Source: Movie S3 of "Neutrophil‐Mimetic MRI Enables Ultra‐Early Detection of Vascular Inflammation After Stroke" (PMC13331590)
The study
The authors make iron oxide microparticles (MPIO, about 1.08 µm in diameter) coated with an antibody against E-selectin, an adhesion molecule of endothelial cells, and test them as MRI contrast probes in mice and on cultured cells.

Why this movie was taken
It is one condition of a flow adhesion assay with four movies (TNF-α-treated or unstimulated cells, each with anti-E-selectin or control IgG particles). Here a layer of bEnd.3 mouse brain endothelial cells, given PBS instead of TNF-α for 18 h, sits in a flow channel. Anti-E-selectin particles (25 µg/mL iron) are injected and a one-directional flow is applied for 5 min (shear stress 4 dyn/cm²; the direction in the image is not stated). Single-panel brightfield view, 20x objective, no fluorescent marker. One image every 5 s, 61 frames; the printed clock (min:s) runs from 00:00 to 05:00. Scale bar 20 µm.

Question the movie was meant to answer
How do the anti-E-selectin particles behave over unstimulated endothelial cells under flow, and do any stay on the cells?

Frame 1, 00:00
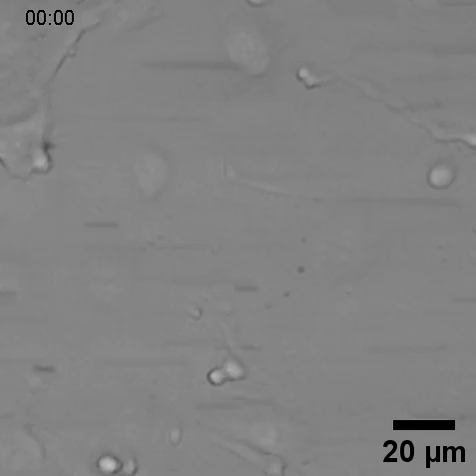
The cells are a layer of bEnd.3 mouse brain endothelium, standing in for the inner wall of a brain vessel. Inflamed endothelium displays E-selectin, whose fast, force-tolerant bonds catch passing leukocytes. TNF-α switches on its gene largely through NF-κB; resting endothelium generally carries little. These cells received only PBS, so the assay asks whether antibody-coated particles find enough E-selectin, or any non-specific hold, to resist 4 dyn/cm², a shear within the range of venules.

The cells lie flat and spread, so thin that only some margins, ridges and probable nuclear bulges stand out by refraction. A few round, refractile bodies on the layer are probably loosely attached or dying cells, or their blebs. Flow is already running: particles smear into parallel streaks along one axis during the exposure. Short, dark streaks of about 10 µm are probably particles travelling slowly close to the cells, whereas long, faint ones are probably faster and higher in the stream. This single frame does not give the direction of travel.

A few compact dark dots near the middle of the field are unsmeared and of roughly particle size. They could be particles already held on the cells, or cell granules or debris; only persistence or displacement in later frames can begin to separate these.

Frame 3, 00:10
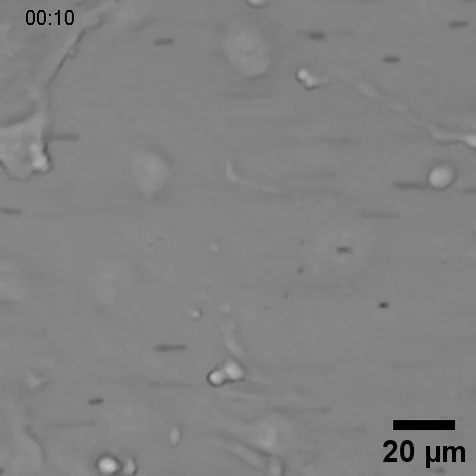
The unstimulated endothelium catches none of the passing particles that can be checked over these 10 s. None of the distinct streaks at 00:00 or 00:05 is still in place in the next frame, so those particles moved on within 5 s, as expected if too little E-selectin is available for a lasting antibody bond.

More particles now seem to travel near the cell surface, since short, dark streaks are commoner. Dense iron oxide beads probably settle toward the cells, though a more concentrated part of the injection could be arriving. The shortest streak, about 3 µm, may be a particle slowed by the cell surface or briefly tethered; the next frames must show whether it stays.

The small dots near mid-field keep their positions, so they are not free particles in transit. They fade slightly, perhaps through focus, and could still be cell granules, debris or beads attached before recording. The cells themselves do not visibly respond.

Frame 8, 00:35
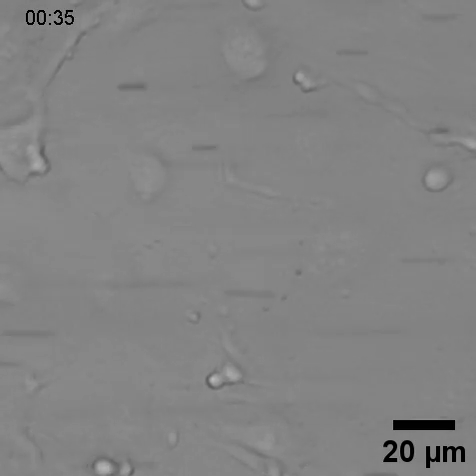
The unstimulated endothelium still holds none of the arriving particles. The nearly unsmeared particle at 00:10 is gone by 00:15, so at most it paused briefly. Others slow beside the rounded bodies at 00:15, and a few short streaks cross the layer at 00:20 and 00:25, but none stays in place for the next frame. Particles therefore probably do reach the cell surface, and what is missing is a lasting bond. At this shear, drag on a 1 µm bead near a wall should be only a few piconewtons, which a handful of antibody–E-selectin bonds could probably resist. Too few available E-selectin molecules is the likeliest reason, although fast passage also leaves little time to bind.

By 00:35 most streaks are longer and fainter again, which weakens my earlier idea of steady settling; the near-surface supply simply fluctuates. The mid-field dots remain without new neighbours, so they still look like pre-existing granules, debris or beads. The cells keep their shape.

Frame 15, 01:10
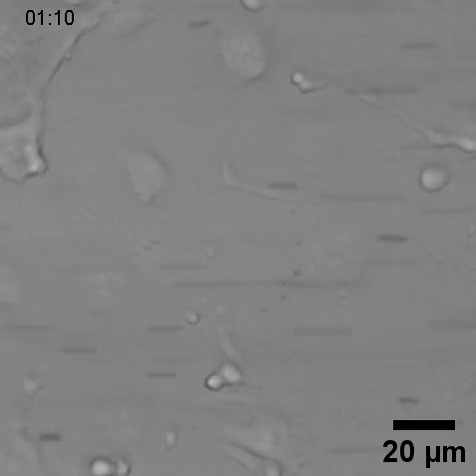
The unstimulated endothelium still makes no lasting catch, although one particle apparently stops for a moment. At 00:45 a compact, nearly unsmeared dot lies over the flat layer, more than 10 µm from the large oval bulge that is probably a nucleus; by 00:50 it is gone. If it is a bead, it stood nearly still during that exposure, so a brief tether is possible, through a rare E-selectin molecule or a non-specific contact, without any obvious projection to stop it. At 01:05 an irregular streak passes the small rounded body and another lies by the paired bodies; neither remains at 01:10, so these obstacles probably slow or deflect particles without trapping them.

At this shear, a free bead skimming the cells should cross the field in about a second, so each frame probably samples new particles and shorter pauses can be missed. Some streaks are thick, perhaps clumped beads, yet these do not stay either. The mid-field dots persist and the cells look unchanged.

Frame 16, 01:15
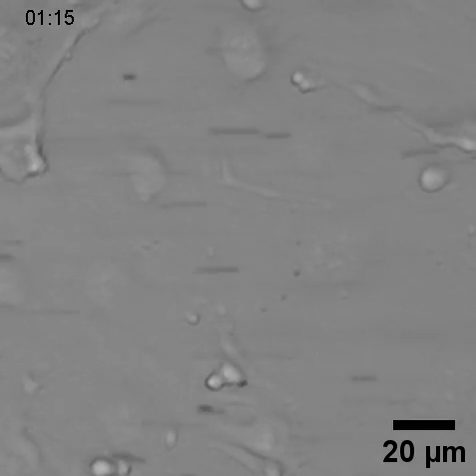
The unstimulated endothelium still shows no confirmed capture, but several particles now linger where cells or rounded bodies project into the flow. None of the distinct streaks at 01:10 remains at 01:15. A new compact dark spot lies against the flank of the paired rounded bodies, making it the best candidate here for a held bead; a particle caught in passing would look the same, so it must persist to count.

Just below that pair, another particle leaves a dense head with a faint tail. It probably changed speed within one exposure, spending longer at the head, as in a brief tether or a pass through slow fluid near an obstacle; two overlapping beads could also look like this. A curved streak beside the lower rounded bodies suggests that flow bends around them. Such pauses would need local slowing or non-specific contact, not necessarily E-selectin. The mid-field dots persist, and the cells do not visibly respond.

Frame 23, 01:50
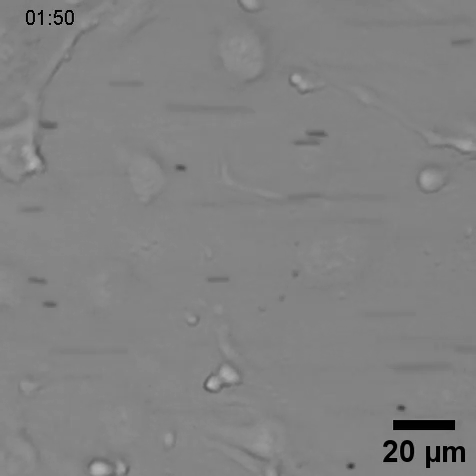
The unstimulated endothelium briefly holds one particle here but keeps none. The best capture candidate, at the flank of the paired rounded bodies at 01:15, is gone by 01:20, so it was at most a brief stop. Another compact dot sits on the same pair at 01:30, is still at the same place at 01:35, and is gone by 01:40: this is a real hold of at least 5 s, and this projecting pair may repeatedly slow or touch beads without keeping them. Dots seen against the flat layer, such as the one at 01:25, vanish by the next frame.

Antibody–antigen bonds often outlast seconds, so such short stops fit non-specific contact or local slowing better than several E-selectin bonds; a single, quickly broken bond cannot be excluded.

Few particles pass near the cells at 01:40, but many short streaks appear at 01:50, again suggesting fluctuating supply. Three new compact dots at 01:50, one about 5 µm from the nuclear bulge nearest the left-hand cell margin, still need to prove they persist. The older mid-field dots remain, and the cells show no visible response.

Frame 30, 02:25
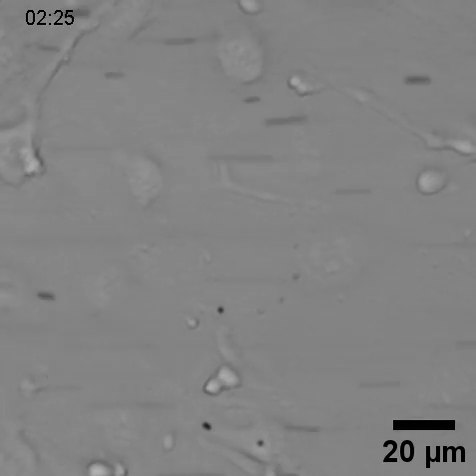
The unstimulated endothelium now makes its first lasting catch. A compact dark particle, absent at 01:50, appears at 01:55 on the spread cell below the paired rounded bodies and is still there at 02:25. It shifts by no more than about 0.5 µm on that cell, so it is firmly held for about 30 s rather than rolling. A second, elongated spot, about twice the size of a single bead and so probably two joined beads, stops about 18 µm away, nearer the paired bodies, at 02:20 and holds for at least 5 s. A third, about 10 µm from the small rounded body above the pair, is new at 02:25 and unproven.

The hold could come from a few basal E-selectin molecules bound by several antibodies, or from non-specific sticking; only the IgG condition can help separate these. Retention remains rare: the three candidates from 01:50 are gone by 01:55, and other brief stops also vanish. Most particles still pass, consistent with scarce binding sites, and the cells keep their shape.

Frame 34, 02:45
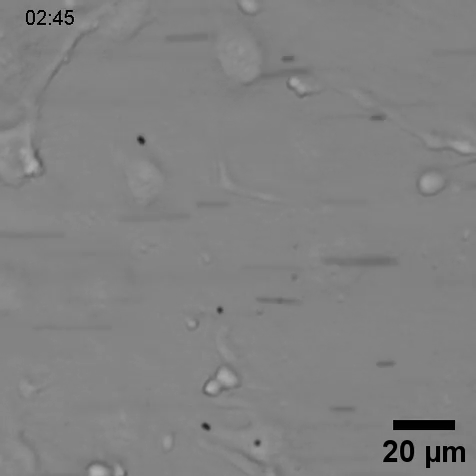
The unstimulated endothelium now holds three particles or small clusters, so sparse retention is becoming cumulative. The dot near the small rounded body, unproven at 02:25, stays through 02:45, as does the elongated spot below the paired bodies. The first catch has lasted 50 s; it may have shifted by up to one bead diameter, too little to call rolling. Flow continues past all three, so each attachment withstands the drag. Several bonds or contacts probably share the load, through scarce basal E-selectin or non-specific adhesion.

At 02:45 a fourth compact spot, probably two joined beads, appears beside the nuclear bulge nearest the left-hand cell margin; it must still persist. If the elongated spots are doublets, clumping may help by adding contact area, though it also raises drag. A thick smear close to the held doublet at 02:40 is gone by 02:45, so that particle or clump did not join it. Most particles still pass, and the cells do not visibly respond.

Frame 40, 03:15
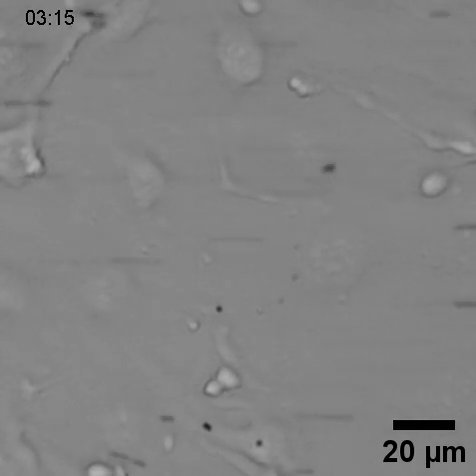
The unstimulated endothelium now loses some of what it catches, so retention stays sparse. The probable doublet beside the nuclear bulge is still held at 02:50 but gone by 02:55. At 03:00 another particle stops about 3 µm from the first catch, stays through 03:10 and is gone by 03:15, while its neighbour remains. These releases suggest a spectrum of attachment strength: one or a few weak contacts may let go within seconds, whereas the three lasting particles or clusters probably have more bonds or firmer non-specific contact. They have now held for about 50 to 80 s. The bead near the small rounded body has begun to creep, by about 0.6 to 0.7 µm along the flow axis since 02:45, so its attachment yields a little without letting go.

The close landing hints at a locally favourable patch or slower flow around a held bead, but two particles could meet there by chance. Particles also pass the isolated rounded body at 02:55 and 03:10 without staying. A compact spot on the open layer at 03:15 is unproven, and the cells show no clear response.

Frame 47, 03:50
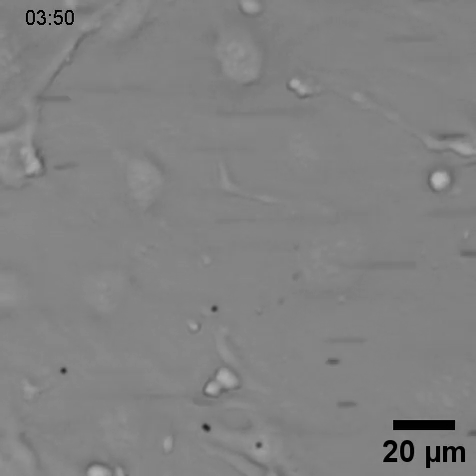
The unstimulated endothelium adds a fourth held particle, so retention is still sparse but growing. A bead absent at 03:25 sits by a thin cell process on the left of the layer at 03:30 and remains there at 03:50. At 03:30 a thin streak about 10 µm long ends at it, on the side toward the isolated rounded body. If this is its approach path, flow runs from that body toward the left-hand process. The three older catches have now held for about 85 to 115 s, probably with several contacts each. The spot on the open layer at 03:15 is gone by 03:20, and most particles still pass.

The bead near the small rounded body creeps about 1.2 to 1.7 µm, depending on which neighbour serves as reference, roughly 35 to 50 nm/s and probably downstream. It starts with a step of about half a micrometre or more between 03:15 and 03:20. Far too slow for free transport, this could be rolling as contacts break and re-form, or a moving cell surface carrying the bead.

The isolated rounded body touches a particle at 03:30 but does not keep it. Between 03:40 and 03:50 it rounds up and shifts about 2.5 µm. The shift seems to be against the flow, so drag alone would not explain it; retraction, or a tilt about its attachment, could. Nothing links this to the particle.

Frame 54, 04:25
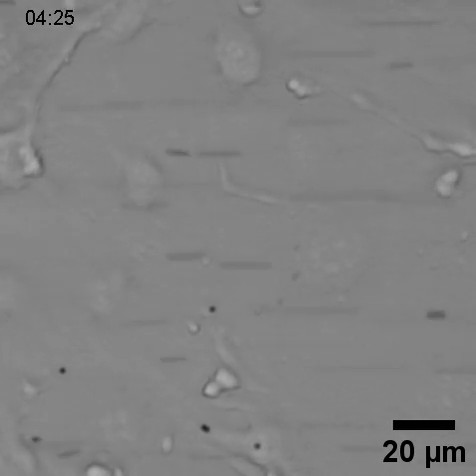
The unstimulated endothelium keeps all four held particles or clusters but adds no confirmed catch, so retention is stable and sparse. The first has now lasted about 150 s, the next two about 120 s and the newest 55 s, which suggests that attachments surviving the first seconds are usually firm, probably through several contacts. The bead near the small rounded body shifts only about 0.5 µm further relative to that body, close to measurement error, so its creep has slowed or stopped, as if it gained firmer anchorage.

Particles pass beside the held bead at the left-hand process at 03:55 and 04:10 without staying; sticking there is not readily self-propagating. A compact spot near the lower left cell margin at 04:25 is unproven.

The isolated rounded body becomes two-lobed by 03:55 to 04:00, about 8.5 µm long where it had been about 7, then keeps that form. It now lies about 4 µm from its place at 03:40, probably upstream, so passive bending by the flow is not the simplest reading. Fresh blebbing, retraction along a tether, or an already two-lobed body tilting would look alike from above. The spread cells look unchanged.

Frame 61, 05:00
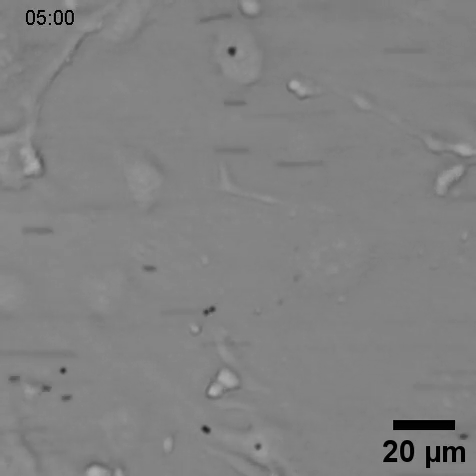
The unstimulated endothelium gains two more held particles, ending with six particles or clusters retained among many that pass. One, about as dark as two beads together, lands on the oval nuclear bulge by 04:35 and stays through 05:00. Cell surface over a nucleus projects into the flow, which may favour contact but also raises shear. Another stops about 2 µm from the bead near the small rounded body by 04:40, probably on its downstream side, and stays; a locally adhesive patch, shelter behind the held bead or chance could put it there. Yet the first catch gains a neighbour only from 04:30 to 04:35, then holds on alone. Older attachments have lasted about 90 to 185 s, probably through several contacts.

Retention is slow and sparse, consistent with basal E-selectin or non-specific sticking; without the IgG condition, this movie cannot separate them. The three short spots near the left-hand bead at 05:00 remain unproven.

The isolated rounded body lengthens from about 8.6 µm at 04:30 to about 12 µm at 05:00, with the elongated form first clear at 04:35, by tilting or changing shape; the spread cells do not visibly respond.

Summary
E-selectin is the adhesion molecule by which inflamed endothelium catches cells from the blood. TNF-α induces it, and resting cells generally carry little (PMC11294169). Here an unstimulated bEnd.3 layer meets antibody-coated beads at 4 dyn/cm². A bead stays only if its bonds or contacts form during a brief encounter and then resist the drag. From 00:00 to 01:50 the cells make no lasting catch: beads stream past, and the longest stop, on a projecting rounded body at 01:30, lasts 5 to 10 s. The first bead holds from 01:55. A doublet and another bead follow by 02:20 to 02:25, a fourth at 03:30, and two more particles or clusters by 04:35 and 04:40. All six remain at 05:00. Other beads let go after 5 to 15 s, so attachment strength varies; longer-lasting beads probably have several contacts. The faint mid-field dots present from the start are far weaker than a held bead, so they are probably cell granules or debris. The spread cells show no visible response. One loosely attached rounded body changes outline.

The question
Most anti-E-selectin particles pass over the unstimulated cells without lasting attachment, but a few do stay. Six single particles or small clusters are retained at 05:00, held for about 20 to 185 s; the short spots near the left-hand bead at the end are unproven. The movie answers the question clearly for behaviour in this field: 00:00 and 01:10 show passage without new captures, 02:25 and 03:15 show the same held particles, and 05:00 shows the final set. It answers only partly why they stay. The study's companion movies help. With control IgG beads on unstimulated cells, only one particle, cut by the field edge, persists over the last 15 s; with IgG beads on TNF-α-treated cells none holds for 20 s. With anti-E-selectin beads on TNF-α-treated cells, nearly 60 holds of 20 s or more occur, starting within the first 10 s, although similar numbers of short streaks pass. Scarce basal E-selectin is therefore the likelier reason for the six, but with one field per condition non-specific sticking is not excluded.

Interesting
First, lasting capture begins only after nearly two minutes. Bead supply near the cells does not explain it, since short streaks are about as common before as after, and TNF-α-treated cells catch beads at once; new E-selectin synthesis is unlikely this fast. With six events at a steady rate, so late a start would happen by chance roughly one time in twenty, so confidence in any real delay is low. Replicate fields and faster imaging would test this.

Second, the bead near the small rounded body creeps about 2 µm between 02:45 and 03:50, slows, then gains a neighbour by 04:40. A streak ending at the fourth bead as it lands suggests that flow runs toward the left-hand cell process, which would make the creep downstream, as in slow rolling. Bonds may be breaking and re-forming, or the membrane may carry the bead. The neighbour is clear; the creep's cause is uncertain. Confirmed flow direction, membrane labelling and E-selectin blocking would help separate these.

Third, the isolated rounded body rounds up by 03:50, becomes two-lobed around 03:55 to 04:00, shifting about 4 µm probably against the flow, and lengthens to about 12 µm from 04:35 to 05:00. It may be a dying cell, a bleb or a tethered body that retracts or tilts. The change is clear, its cause unknown. Annexin V with a viability dye, three-dimensional imaging and a no-bead flow control would test it.

